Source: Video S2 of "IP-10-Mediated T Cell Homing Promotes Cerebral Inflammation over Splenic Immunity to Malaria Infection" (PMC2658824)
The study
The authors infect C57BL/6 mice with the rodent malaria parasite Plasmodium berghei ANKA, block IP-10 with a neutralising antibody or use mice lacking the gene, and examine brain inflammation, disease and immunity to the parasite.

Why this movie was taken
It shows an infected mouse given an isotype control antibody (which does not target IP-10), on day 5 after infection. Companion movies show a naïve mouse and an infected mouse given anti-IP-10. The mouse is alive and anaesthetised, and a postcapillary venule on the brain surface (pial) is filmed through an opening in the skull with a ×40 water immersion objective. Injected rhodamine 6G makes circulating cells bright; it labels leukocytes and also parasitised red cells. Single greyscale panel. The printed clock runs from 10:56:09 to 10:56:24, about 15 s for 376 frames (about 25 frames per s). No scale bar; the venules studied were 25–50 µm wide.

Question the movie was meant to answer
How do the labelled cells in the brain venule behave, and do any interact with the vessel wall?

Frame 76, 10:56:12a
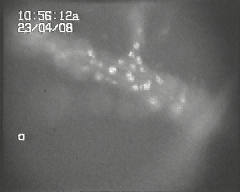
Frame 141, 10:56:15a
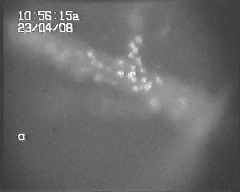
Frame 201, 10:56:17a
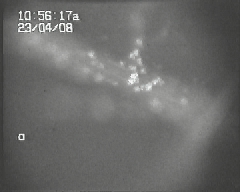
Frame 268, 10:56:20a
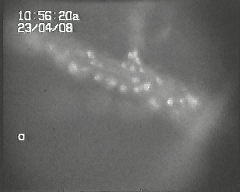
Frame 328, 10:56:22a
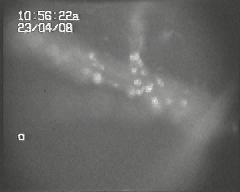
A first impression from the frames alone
Late-arriving cells stack at the confluence, then leave almost together while older neighbours stay. Seen: successive slow cells merge into one bright mass (about frames 140-201), which becomes a tall column joined to a side chain (frames 201-215). Between about frames 215 and 236 several cells leave toward the bend, and separate single cells remain near the earlier sites. Known: near-wall cells can raise drag on each other and can also capture or shield one another. Inference: the near-simultaneous departure suggests coupled failure, such as cell-cell adhesion, collision or a brief rise in shear, rather than independent expiry of bonds. A chance coincidence of a few cells is not excluded. The notes describe the release but leave its cause open.

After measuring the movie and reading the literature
Three slow-rolling cells leave one junction nearly together
In a brain venule of a malaria-infected mouse, three slowly rolling labelled cells bunch among stuck cells where two vessels meet and then leave within about a third of a second; they were not all touching, and one such event cannot tell a shared trigger from coincidence.

Where a side branch joins a brain venule of an infected mouse, many labelled cells are stuck to the wall while others roll past. The first reader saw rollers build into a pile that emptied almost at once. Tracking at full frame rate after motion correction confirms the core of this, once, in one vessel.

What cannot be tested comes first. Flow is too fast to measure here, nothing blocks adhesion, and no second example exists in the two companion movies, which have too few interacting cells to be a fair test.

Three cells do the moving. Two come down the main venule, slow, and line up as a column, X above Z. The third, Y, creeps along the so-called chain. None is truly parked. The bright solid shape is these three blurred with resident cells, one lying beneath the column.

All 3 movers leave within frames 218-227, and all 8 resident peaks hold. X flies off at about 6 pixels per frame and is caught again beside another stuck cell. Y starts within a frame or two of X and resumes ordinary rolling. Z drifts, steps at frame 223 and follows.

Direct contact does not explain the whole release. X and Y were three to four cell diameters apart with a stationary cell between them, and X reached Y only after Y had begun. X and Z were close enough for one exit to free the other, though Z was already creeping.

A shared trigger is neither shown nor excluded. The release falls in a motion pulse and shortly after a fast cell leaves the branch. Yet five pulses and several fast streaks passed the pile with no release.

Chance is possible but not comfortable. Over the whole vessel, three dwell-ending departures in ten frames turn up in 14-58% of shuffles. Limited to the confluence, that falls to 1-14%, and for three specific waiting cells to about 0.4-2.6%. These tests were chosen after seeing the event, and the first, looser test was too kind to chance. I put independent release at about half.

One lone cell in Video S3 slows near two residents and then shoots off, so slowing and abrupt release need no pile.

The source paper counts rolling and adherent cells but not bunching or release timing. Sudden acceleration when tethers break and capture beside adherent neighbours are described elsewhere, as is slow rolling in this disease model. What remains new is the near-simultaneous departure alone, worth little until it is seen again with flow measured.

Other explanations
1. Shared mechanical trigger (about 27%). FOR: X and Y start within a frame or two although not touching; they start in a motion pulse; a fast labelled cell leaves the branch corner at f215-216 (z 3.3-4.0), and an upstream streak at f222-223 (z 2.8-3.4) accompanies Z's step. AGAINST: pulse frames are 26% of the movie and 5 pulses in f150-216 released nothing; a streak in the preceding 3 frames is expected 12-17% of the time, and corner streaks were present in 5-10 frames of f150-216 without release. Loose departures fell on pulse frames 11 of 31 times against about 8 expected, not significant. Neither trigger alone is sufficient.
2. X's exit frees Z (about 15%, may add to 1). FOR: about 8 px apart; Z drifts as X leaves and steps 5-8 frames later. AGAINST: Z was descending before f204 and leaves by another path. Does not explain Y.
3. Direct contact coupling of the whole pile (about 3%). AGAINST: X and Y were 22 px apart with a stationary cell between; X reaches Y only at f222-223, after Y began; Y is not swept along; 8 of 8 residents hold.
4. Artefact or overlap creating the release (about 3%). Overlap explains the solid look of the pile, not the displacements.

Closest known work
Nearest: PMC8230032 (passages read), a review of neutrophil tethers. Same: a slow roller suddenly accelerates when a tether breaks. Differs: jumps of about 2 µm in single cells; no joint release in passages read.
PMC3281875 (passages read): flow around a tumour cell meeting an adherent neutrophil; drag on paired cells falls and aids capture beside a neighbour. Same: interaction with an adherent neighbour. Differs: in vitro, mixed cell types, no group release.
PMC4102563 (passages read): same malaria model; rolling monocytes slow as disease worsens. Differs: rolling cells scored singly.
PMC3118350 (passages read): rolling and adherence in the same model; no clusters in passages read.
Search hits not opened: PMC6008471, PMC5437312.
Left as new: only the near-simultaneous departure of three slow rollers from among residents that hold, seen once.

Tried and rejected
Splice, duplicate frames or drift: rejected. Contact failure from X to Y: rejected by distance and order. Motion pulse or fast passing cell as sufficient trigger: rejected, as both occurred without release. My first chance test was too lenient because it counted a cell's successive steps; the stricter rerun lowered my confidence in chance. Vacancy detector: it finds X and Y (positive control) but is blind to Z. In S1 it returned 1 event and in S3 5, all successive steps of one roller. Lumen flow speed: not measurable, as free cells are one- or two-frame streaks. Ten literature searches found no report of joint release; they match only titles and abstracts, so absence is weak.

